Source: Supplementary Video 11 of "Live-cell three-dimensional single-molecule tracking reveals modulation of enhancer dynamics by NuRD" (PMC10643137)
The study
The authors use live-cell imaging, single-molecule tracking and Hi-C in mouse embryonic stem cells to ask whether the chromatin remodelling complex NuRD affects how enhancers move and contact promoters. MBD3 is the subunit that links the two halves of NuRD.

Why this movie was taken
To follow a genomic locus directly, rather than a protein bound to it. Inactive Cas9 fused to GFP (dCas9-GFP) is guided by a single gRNA to DNA repeats near the Nanog enhancer, so labelled loci should appear as bright spots (white on grey) over background from freely diffusing dCas9-GFP. The cells carry tamoxifen-inducible MBD3; whether it was induced in this movie is not stated. Imaging is in one 2D plane. Printed clock 0.0 to 99.5 s, 200 frames, about 0.5 s apart. Scale bar 2 µm. Coloured lines are the tracks of the spots; the colour code is not explained (it may be time).

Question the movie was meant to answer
How does a locus near the Nanog enhancer move over time, and does the character of its motion stay the same or vary?

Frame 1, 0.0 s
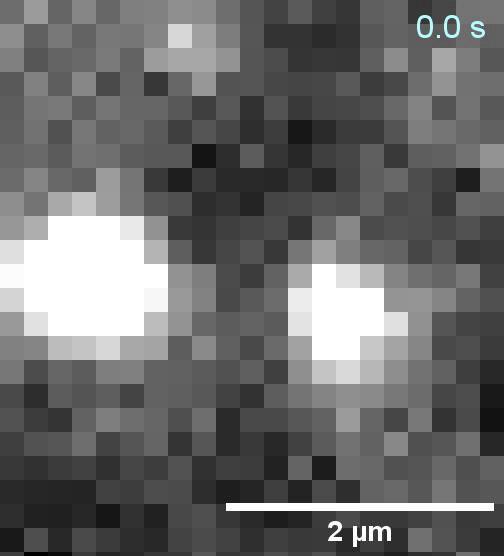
In these mouse embryonic stem cells, a repeat array beside the Nanog enhancer gathers many copies of dCas9-GFP through one guide RNA, so the chromatin itself becomes visible. Nanog helps maintain pluripotency, and its enhancers must come near its promoter to act on it. A locus like this is a segment of a long, crowded polymer. Thermal forces jostle it while its neighbours pull it back, so chromatin loci usually move subdiffusively. Loop extrusion, transcription and remodellers such as NuRD, whose halves MBD3 joins, could loosen or tighten that restraint. The experiment asks whether the locus keeps one kind of motion or switches between kinds.

At the start, dCas9-GFP is concentrated at two sites about 1.9 µm apart, above a dim haze that fits unbound dCas9-GFP in the nucleoplasm. A wider recording of the same cell shows both inside one nucleus, near its edge, so they are probably the two Nanog alleles; this separation would be wide for sister chromatids. One site carries two to three times as much signal as the other, perhaps from more bound dCas9-GFP, unresolved replicated sisters or a better position in the focal plane. Its display is saturated, so its apparent width of about 1 µm does not measure the chromatin's size. No track exists yet, so mobility is still unknown.

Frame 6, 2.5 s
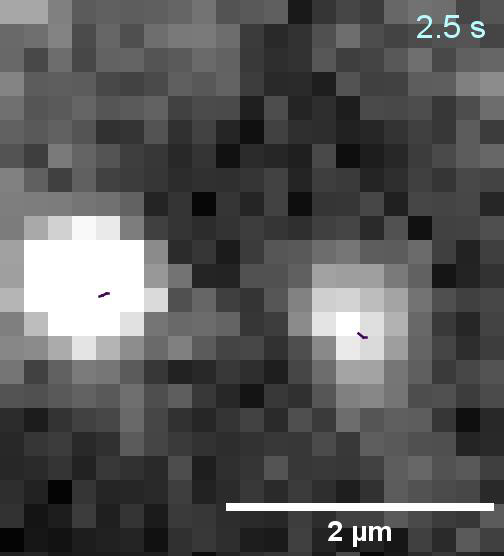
Both loci behave like segments of a tethered polymer: over 2.5 s each track stays within roughly 0.1 µm, and the separation remains about 1.9 µm. Unbound dCas9-GFP would cross micrometres in this time, so these signals fit dCas9 held on chromatin. The small steps are probably thermal jostling restrained by the surrounding fibre. The two tracks do not extend in a shared direction, which argues against stage drift or whole-nucleus movement as the main cause, although localisation error could account for much of such short paths. Neither locus has yet shown a change in its kind of motion.

The weaker locus loses signal, becomes patchy at 1.5 s, then partly recovers by 2.0 s. dCas9 usually stays bound far longer, so release and rebinding is unlikely; movement through the focal plane or photon noise is more plausible. The haze also dims slightly, consistent with photobleaching.

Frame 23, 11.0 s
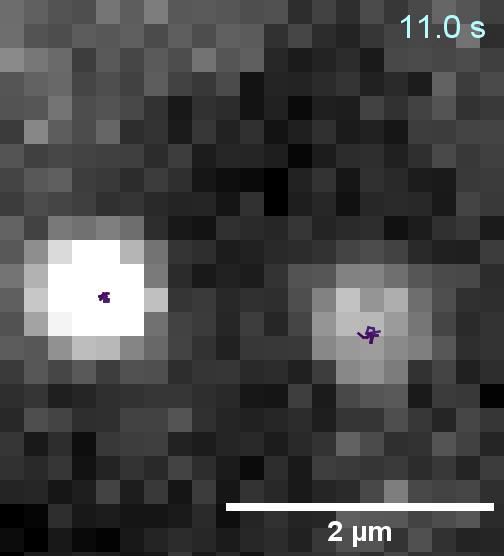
Both loci stay tethered and keep revisiting the same small patch of nucleus. Over these 8.5 s the brighter locus folds its path into a knot about 0.1 µm across, barely wider than at 2.5 s. The weaker one takes a short excursion away from its starting point by 4 s, then loops back across its own path within about 0.17 µm. Free diffusion would have spread the tracks further, so this recrossing fits chromatin whose surrounding fibre pulls it back after each thermal kick.

The weaker locus may sit in looser or less crowded chromatin, but fewer detected photons also make its position less certain, so its wider path does not yet prove greater mobility. The separation remains near 1.9 to 2.0 µm, with no sign of shared drift. Neither locus clearly switches its motion.

Both signals and the haze fade, most simply through photobleaching, though the weaker locus could also be leaving focus.

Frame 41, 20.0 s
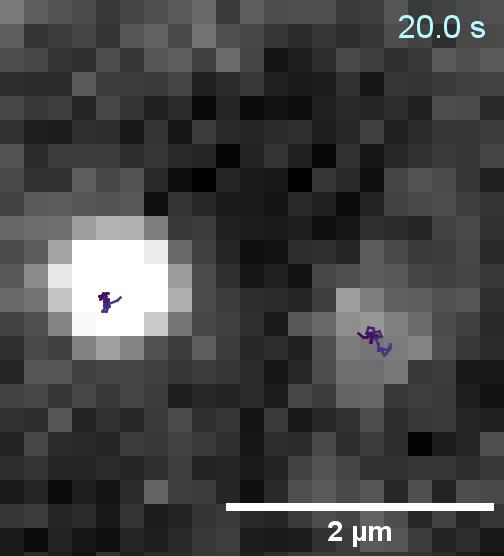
The brighter locus now leaves the patch it had been revisiting, as if its tether has slack or the chromatin around it is shifting. Between 18.5 and 20.0 s it moves about 0.15 to 0.2 µm in a new direction, far more than its usual steps, and its whole signal shifts too, so localisation error is an unlikely cause. The weaker locus makes no matching step. In a wider recording of this cell, the rest of the nucleus shifts by less than 0.03 µm and barely turns at this time, so the locus is moving relative to its nucleus.

The gentler movement before this is different. From 11 to 14.5 s the brighter locus creeps a little under 0.1 µm and the weaker one about 0.15 µm in a partly shared direction, while the nucleus shifts about 0.05 µm the same way, so nuclear or stage movement probably explains much of the brighter locus's creep.

The late step hints at varying mobility, but one excursion could still be chance within ordinary subdiffusion. Polymer relaxation or active forces could produce it; NuRD's role cannot be read here. The weaker locus fades faster than the haze, so it is probably also leaving focus, making its position less certain.

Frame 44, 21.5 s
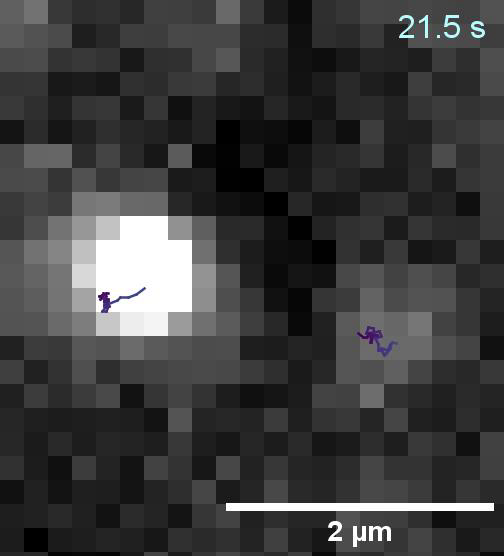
The brighter locus is now travelling rather than rattling in place: it takes three successive steps of roughly 0.06 to 0.08 µm, all in much the same direction and continuing its move at 20.0 s. It is now about 0.3 µm from where it paused at 18.5 s, having covered the distance at about 0.1 µm/s. In a simple tethered polymer, each step tends to be partly undone by the next, so this persistence strengthens the case for a change in motion.

The whole dCas9-GFP signal moves with the track, so this is not a fitting error. The weaker locus shifts less than 0.1 µm, and their separation falls from about 2.15 µm at 18.5 s to 1.95 µm. The rest of the nucleus, seen in the wider recording, moves by less than 0.03 µm and does not measurably turn, so stage drift or whole-nucleus rotation cannot explain the run. A deformation confined to this edge of the nucleus still could.

Underneath, a larger chromatin domain may be carrying the locus along, or a constraint may have loosened and let strained fibre relax. In other cells, beads pushed through the nucleus hop from cage to cage only when ATP is available (PMC3471959), so an active contribution is plausible. Transcription or loop extrusion could supply it, but neither is visible here.

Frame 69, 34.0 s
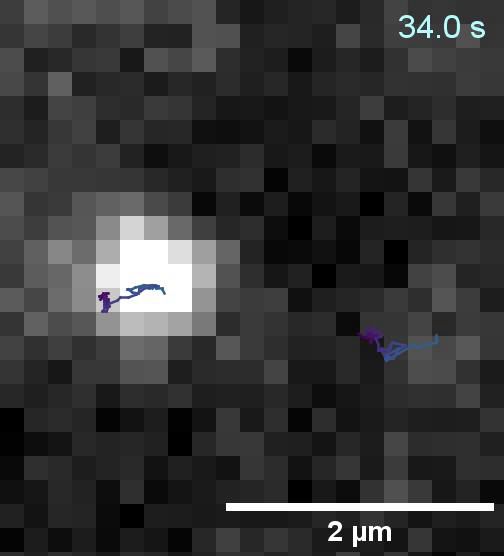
The brighter locus stops travelling and settles into a new, wider patch of nucleus instead of returning to its first one. Its run ends at about 22 s, some 0.4 µm from where it began, and it waits there for about a second. It then recoils by roughly 0.2 µm until 27 s, and goes back out along nearly the same line until about 33.5 s, reaching slightly beyond the end of the run. That retracing looks like chromatin pulled back by its tether, so the run seen at 21.5 s was a short relocation rather than sustained transport. The patch is now nearly 0.3 µm long, against about 0.1 µm for the early knot, which strengthens the case for varying motion.

The weaker locus swings the same way at the same times: it too falls back by about 27 s and is carried outward until about 33.5 s, over some 0.5 µm. It is dim enough to be detected only a few times after 28 s, so single steps of its track are unreliable, but its dCas9-GFP signal averaged over 1 to 2 s shows the move. The nuclear interior does not follow in that direction, so the two loci, less than 2.5 µm apart, may be riding on chromatin or a stretch of nuclear edge that moves as one.

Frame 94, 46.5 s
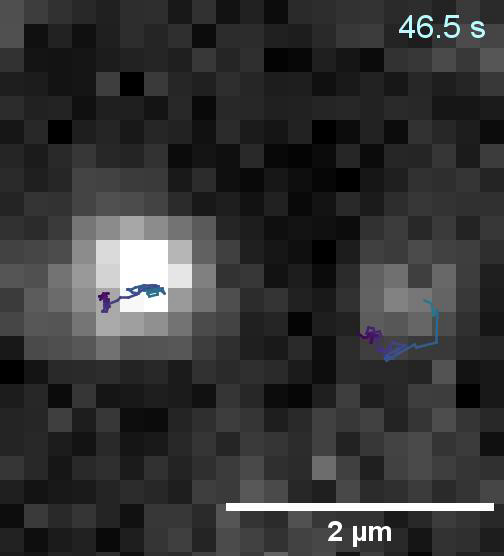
The two loci keep swinging together before each settles, which suggests that the chromatin around them is moving as a unit. The brighter locus falls back about 0.15 µm by 36.5 s, returns outward by 39.5 s, and is then held within about 0.1 µm. The weaker one turns back and out at the same moments, by about 0.2 µm, along the line that joins them. The rest of the nucleus shows no matching swing, so this is local rather than whole-nucleus movement. In other cells, chromatin moves coherently over several micrometres (PMC9225503). The brighter locus is thus restrained again at its new position, though along this line it ranges more widely than in its first 11 s.

The weaker locus also moves on its own: from about 37 to 43 s it shifts roughly 0.25 µm perpendicular to that line, with no matching move by the brighter locus and only about 0.06 µm of nuclear drift. Its straight, then stalled track bridges missed detections between 38 and 44 s, but its averaged dCas9-GFP signal shows a gradual move, mostly between 37 and 40 s, and then a pause. That signal is clearer at 46.5 s than at 34.0 s; bleaching cannot reverse like that, so movement through the focal plane probably contributes to its fading.

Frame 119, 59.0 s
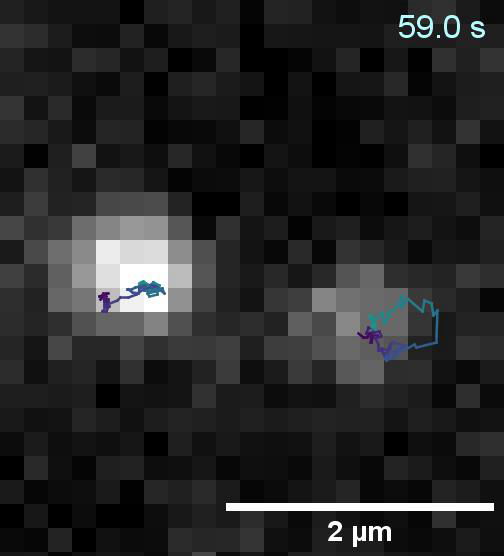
The weaker locus is drawn back to where it began, so its chromatin never escaped its tether but explored a much larger cage than its first seconds suggested. It shifts about 0.2 µm by 48 s, pauses, moves roughly 0.2 µm further between 50.5 and 53.0 s, then lingers within about 0.15 µm. Its path nearly closes a loop about 0.6 by 0.5 µm, and its averaged signal reached slightly farther out, to about 0.7 µm. Its dCas9-GFP signal moves too and grows clearer while the haze keeps fading, so this return is better supported than the outward leg and again suggests that the locus left and re-entered focus.

The brighter locus stays in the patch it reached after its run, creeping back by less than 0.1 µm, so separation falls to about 1.7 µm. The nuclear interior shows no comparable movement, so neither drift nor whole-nucleus rotation explains the return. If these are the two alleles, local surroundings probably matter more than sequence: one fibre settled elsewhere, while the other recoiled. Elastic polymer relaxation would suffice for both; transcription, extrusion or NuRD may contribute unseen.

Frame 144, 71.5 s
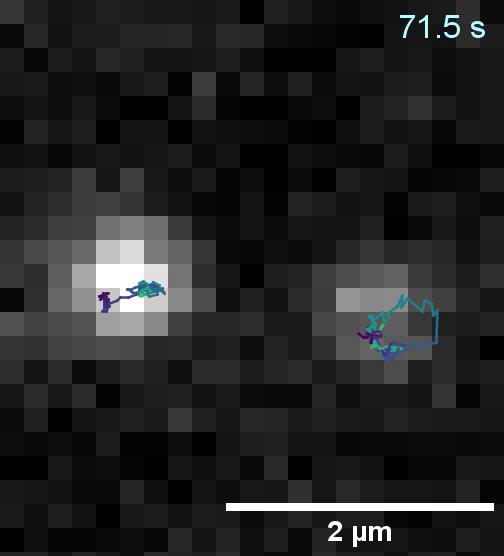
The two loci now show two kinds of restraint side by side: one is held tightly, while the other roams within a wider but still bounded cage. The brighter locus adds 12.5 s of path almost entirely on top of its second patch, within about 0.1 µm. It has stayed there for about 40 s, which strengthens the confined, mobile, confined reading, though this is still one locus.

The weaker locus does not stay at its starting region. Between 63 and 66 s it moves roughly 0.2 µm into ground it visited between 12.5 and 20 s, returns near its start by about 69 s, and by 71.5 s has passed about 0.15 µm to the other side. Its dim dCas9-GFP signal shifts with the track, so localisation error alone is unlikely. The brighter locus makes a smaller shift of about 0.05 µm in the same direction at 64 to 65 s, which may be a faint echo of the earlier shared swings; the nucleus as a whole does not move that way. Retracing old ground fits an elastic fibre repeatedly kicked and recoiling. Its tether is probably longer or its surroundings softer; no sign of directed transport appears, and NuRD's part remains unreadable.

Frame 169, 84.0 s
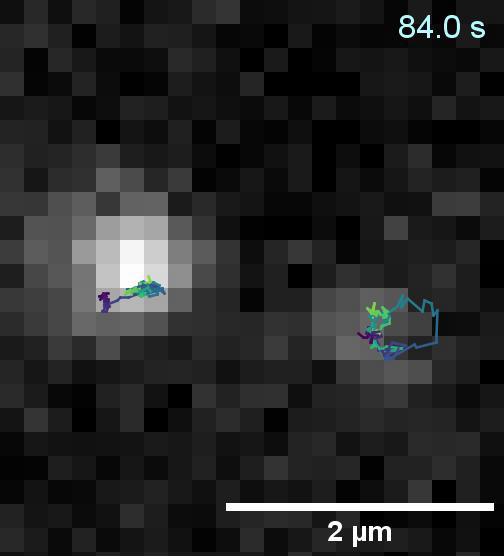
The brighter locus loosens again, so its second patch now looks like a soft cage rather than a fixed anchor. From about 72 to 78 s it creeps roughly 0.1 µm back along the line of its run, which leaves it within about 0.2 µm of its starting region. From 80 s it turns round, moves outward again by about 0.15 µm and steps about 0.1 µm sideways by 84 s. Its dCas9-GFP signal shifts the same way as the track, so this is probably real. The slip covers ground the locus crossed just after its run, as expected if the fibre stretches and recoils around a new resting position.

The weaker locus first holds still, then leaves. From 74 to 81.5 s it stays within about 0.1 µm at a site nearly 0.2 µm from its start; it then sets off and covers about 0.2 µm by 84 s, back across the region of its start, with its signal moving too. Both loci become mobile within a second or two of each other but move in opposite directions across the line that joins them. The nucleus shows no turn that would do this, so local rearrangement or coincidence could explain the timing. Neither locus yet shows sustained transport.

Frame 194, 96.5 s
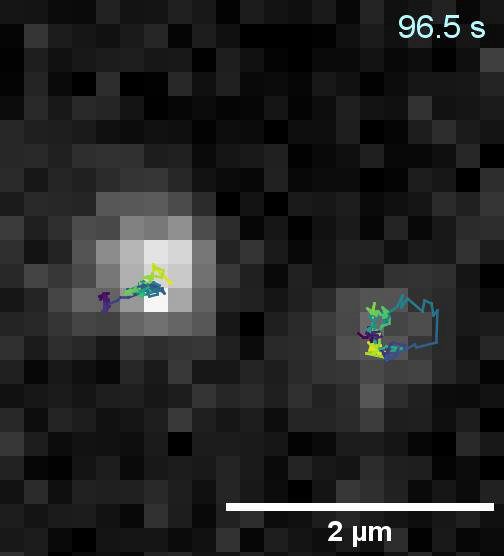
The weaker locus completes a brisk relocation and is then held. The move that began at about 82 s carries it on until about 86 s, roughly 0.3 µm in 4 s in one direction, to ground near its earlier visits; after that it stays within about 0.15 µm for 10 s. Its dCas9-GFP signal travels with the track, and the nuclear interior drifts slightly the other way if at all, so the move is probably real. Its speed, close to 0.1 µm/s, is like that of the brighter locus at 20 to 22 s, so a short persistent run is not special to one locus.

The brighter locus is still exploring beyond its second patch, so the reach of this soft cage depends on how long one watches. It works sideways, most clearly between 88 and 90 s, to about 0.15 µm from the patch's long axis, then curls back toward that axis by 95.5 s, but farther out along it than before. Its dCas9-GFP signal follows roughly the same course. This trip is slower and less directed than its run, as expected for a tethered fibre relaxing and recoiling.

Each locus therefore alternates between tighter and looser exploration; what switches them, and NuRD's part, remain untested.

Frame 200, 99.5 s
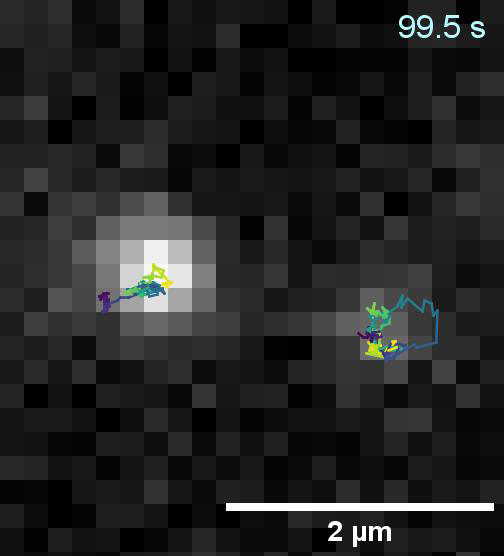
The brighter locus pauses at the edge of its soft cage: over the last 3 s its new path stays within about 0.05 µm, just beyond its second patch, as expected for chromatin briefly balanced between thermal kicks and the pull of its fibre. The weaker locus moves about 0.15 µm between about 96 and 99 s, back onto ground it visited between 12.5 and 20 s. Its dim dCas9-GFP signal shifts the same way once averaged over a second or two, so the move is probably real.

Over the whole movie, the brighter locus ends nearly 0.5 µm from its start. One short run took it most of that way, but by 78 s it had slipped back to within about 0.2 µm, and a second, slower outward journey of about 0.3 µm brought it to its final place. The weaker one circuits a wide area and finishes within about 0.2 µm of its origin. Motion near the Nanog enhancer therefore varies, between close confinement and brief, looser or persistent movement. Changing tethers or local chromatin rearrangement could cause this. Without a known MBD3 state or a comparison, NuRD's effect remains unresolved.

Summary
In these mouse embryonic stem cells, dCas9-GFP gathers on repeats beside the Nanog enhancer and makes two chromatin loci visible, probably the two alleles, since a wider recording of the same cell shows both near the edge of one nucleus. Each behaves as a segment of a long polymer, jostled thermally and pulled back by the fibre and its crowded surroundings.

The brighter locus stayed within about 0.1 µm until 11 s, crept slightly with the nucleus, then ran about 0.4 µm between 18.5 and 22 s. It recoiled by 27 s, went back out by 33.5 s, swung once more, and from about 41 s was confined around a new position. From about 72 s it loosened, slipping back to within 0.2 µm of its start, then moving outward and sideways; it ended nearly 0.5 µm from its start.

The weaker locus circuited an area about 0.7 by 0.5 µm, returned near its origin by 59 s, then repeatedly revisited old ground, with one brisk 0.3 µm relocation between 82 and 86 s. From about 24 to 40 s both loci swung together along the line joining them. The rest of the nucleus moved far less than either locus in these events. Photobleaching dimmed both signals, and the weaker one also left and re-entered focus.

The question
The movie answers this for one cell: a locus near the Nanog enhancer moves mostly by small, recrossing steps inside a restricted region, and the character of its motion varies. The brighter locus shows this best. Its mean squared displacement barely grows with time over the first 18 s, whereas during the run it grows almost as for directed motion (exponent about 1.8). The run, 0.4 µm in 4 s, exceeds what steady subdiffusion matched to this locus's own average would give (under 0.3 µm in 99% of simulated tracks), so one unchanging Gaussian process is a poor description. It was confined elsewhere at 46.5 to 71.5 s and looser again at 84.0 and 96.5 s. The weaker locus supports this, though few of its positions between 28 and 44 s were detected. Stage drift and whole-nucleus rotation do not explain the run, but deformation of the nearby nuclear edge could contribute to the movements. With two tracks and MBD3 induction unstated, NuRD's effect cannot be judged.

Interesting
1. The brighter locus ran, reversed and returned along nearly one line, and its second patch was also elongated. Its chromatin may recoil along a stretched fibre or move through a gap between denser domains. Confidence is high that the run was real relative to the nucleus, low about its cause. Track many loci in 3D with a DNA or nuclear-envelope reference, with and without ATP depletion, transcription inhibition or cohesin depletion.

2. Between 24 and 50 s the two loci moved together along their joining line (correlation about 0.7 over 2 s steps) while the rest of the nucleus did not. They may ride on one coherent chromatin region or on a deforming nuclear edge; coherent chromatin motion over micrometres is known in other cells (PMC9225503). Confidence is moderate, because smooth random paths can match by chance (about 2 to 4% here). Image labelled DNA and lamin with both loci.

3. The weaker locus roamed more widely than the brighter one. Local chromatin environment or allele activity may set each tether. Confidence is moderate that the roaming is real, since averaged signal follows the track and the range far exceeds its noise, but low about the cause. Compare photon-matched loci against fixed-cell controls, while imaging nascent Nanog RNA.

4. The brighter locus carried two to three times the dCas9-GFP of the weaker one at the start, and still about twice when the weaker one was clearest near 60 s. It may contain unresolved replicated sisters, which could also alter its mobility, or have more bound dCas9. Confidence is low, because focus differs. Take z-stacks with a PCNA replication marker and measure intensity through S phase.

